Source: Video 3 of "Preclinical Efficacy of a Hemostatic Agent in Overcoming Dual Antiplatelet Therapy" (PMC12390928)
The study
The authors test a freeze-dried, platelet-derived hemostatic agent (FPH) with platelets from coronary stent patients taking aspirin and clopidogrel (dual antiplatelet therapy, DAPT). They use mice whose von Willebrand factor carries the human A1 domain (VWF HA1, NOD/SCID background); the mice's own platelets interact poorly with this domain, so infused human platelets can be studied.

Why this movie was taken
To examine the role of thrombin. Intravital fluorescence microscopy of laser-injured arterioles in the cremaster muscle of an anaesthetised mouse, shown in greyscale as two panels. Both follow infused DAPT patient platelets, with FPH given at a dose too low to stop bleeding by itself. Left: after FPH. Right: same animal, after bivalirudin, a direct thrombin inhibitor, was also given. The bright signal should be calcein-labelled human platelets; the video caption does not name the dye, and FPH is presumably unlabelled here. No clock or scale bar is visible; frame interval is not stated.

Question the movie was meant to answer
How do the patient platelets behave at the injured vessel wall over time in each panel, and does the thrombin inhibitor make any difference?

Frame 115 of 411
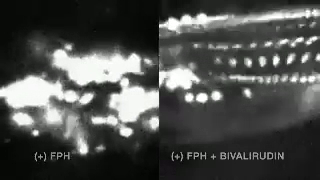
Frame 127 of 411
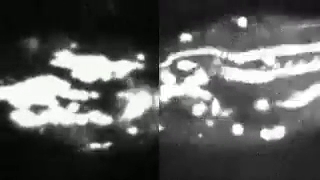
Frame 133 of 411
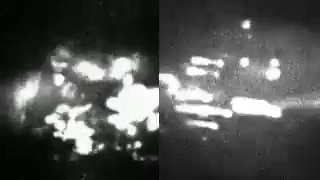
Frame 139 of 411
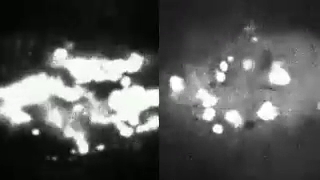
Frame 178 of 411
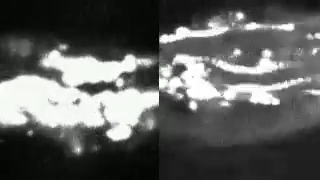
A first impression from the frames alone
Slow wall-hugging platelets pass the attached platelets without stopping. Frames: in several views (115, 265, 328, 374) a continuous bright line runs along the upper-wall row, and at 338 closely spaced dots run past it, while tracks deeper in the lumen have wider dots. Attached cells before and after stay few. Inference: if each track is one platelet recorded repeatedly within a displayed frame, these platelets move slowly enough to overlap their own images. They would then be translocating on or near the wall, probably through GPIbα-VWF A1, without firm arrest. That would place the defect under bivalirudin plus DAPT after contact, at the step from transient bond to stable integrin bond. Simple slow flow near a wall, without any bond, is the main alternative.

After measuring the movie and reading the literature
Platelets near the vessel wall mostly just flow slower
Under bivalirudin, platelets passing beside the few stuck ones leave tightly spaced or continuous trails, but in the 36 of 62 near-wall trails whose spacing can be read they move at roughly half to two-thirds of mid-vessel speed, as expected for free flow, so the movie gives no positive evidence of brief sticking.

What is missing comes first. The movie has no timing, and a simulated pause leaves no mark in a maximum projection. Pauses, arrests per pass and true speeds therefore cannot be measured, and the FPH panel shows too few trails to compare.

When thrombin is blocked, few patient platelets build up at the injured arteriole wall, yet labelled cells keep streaming past. The first reader saw continuous bright lines beside the attached cells and asked whether these are platelets dragging along von Willebrand factor without stopping.

The lines exist. Each displayed frame seems to show the same cell many times over, so dot spacing measures speed if the exposure interval is constant. Of 62 displayed frames with a near-wall streak, 36 resolve into regular dots, 10 are irregular and 16 stay unresolved. The 36 have a median gap of 8.9 px. Across three windows, spacing rises from about 9 px close to the wall to 14-15 px in mid-stream. A simple parabola would predict only 2.5-5 px in the two bins nearest the wall. The readable cells are thus, if anything, faster than that estimate; a blunted profile, or cells above or below the wall plane, would give this. The method reads slow cells least well, so this speaks for the 36 and not for all 62.

A flow-chamber study counts platelets at or above half the local fluid speed as unbound. The readable cells would pass, but here the fluid speed is only estimated from the same movie. In three trails, spacing beside the attached row does not clearly differ from spacing farther on.

The continuous look has a plain possible cause. Bright dots clip, and simulated clipped dots merge at gaps of 3-6 px, depending on brightness; free flow about 8 px from the wall would give about 4 px. That is an inference for 265 and 328, the two of the reader's five frames with no readable dots. Some other unresolved hits come in bursts (388-390, 403-406) and may be tissue motion. Some lines may hold more than one cell.

Three attached upper-row cells hold position across sharp stretches, so firm attachment still occurs with the inhibitor; how often is untested. One beaded trail also appears in the uninjured vessel of Video S1.

All figures of the source paper were viewed; it plots areas, not motion. A humanized VWF mouse was already used to trace platelets past a thrombus, with near-wall slowing modelled by flow alone. Transient bonding is neither shown nor excluded for the unresolved lines; raw, timed frames would decide.

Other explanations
1) GPIb-VWF translocation without arrest. For: injured wall and human A1; 16 unresolved trails could be slower; pauses would not show. Against: 36 of 62 trails move at or above the parabola's near-wall speed; 265 crosses about 139 px within one displayed frame. About 0.13 for at least some unresolved lines.
2) Several cells or a small aggregate merged into one line. For: 374 is thick with separate dots on its edge; 376 is thick. Compatible with the best explanation; about 0.4 as a contributor.
3) Tissue-motion smear. For: 266 and 116 smear attached cells too; unresolved hits cluster at 388-390 and 403-406. Against: 265, 328, 340 and 345 are sharp. About 0.3 for part of the 26, 0.05 for the named frames.
4) Hydrodynamic slowing in the wake of the attached row. In 3 trails no clear local slowing. About 0.15 as a contributor.

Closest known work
PMC3788741 (passages opened): nearest. Humanized VWF-A1 mouse (R1326H), human platelets, laser-injured cremaster arterioles, 66.7 fps; traces platelet trajectories past a thrombus, and models near-wall slowing before and after a thrombus by flow alone. Differs: no DAPT, FPH or bivalirudin. Left as new here: nothing beyond an uncalibrated description under bivalirudin.
PMC4788635 (passages opened): A1 flow chamber; platelets at or above half the hydrodynamic velocity are counted unbound. Same test, but calibrated and in vitro.
PMC3176312 (passages opened): spinning-disk movies with platelets briefly touching down in cremaster venules; no thrombin inhibitor.
PMC12390928 (source, passages opened).

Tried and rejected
My first claim that trails show no pauses is withdrawn: a pause leaves no mark in a maximum projection. Hits of 7-9 px deeper than 25 px are probably second harmonics and were left out of the fit. Some peak gaps were irregular: up to 20.2 px in 374 and 13.8 px in 340 and 345, probably missed or clipped dots. Exposures per displayed frame could not be fixed, so no absolute speed. Row tracking works only in sharp stretches. Arrests per pass between panels: not possible. Wall fits: the lower wall was poor beyond frame 196, so a fixed 118 px diameter was used and upper-wall lines for checks were set by eye from a check.

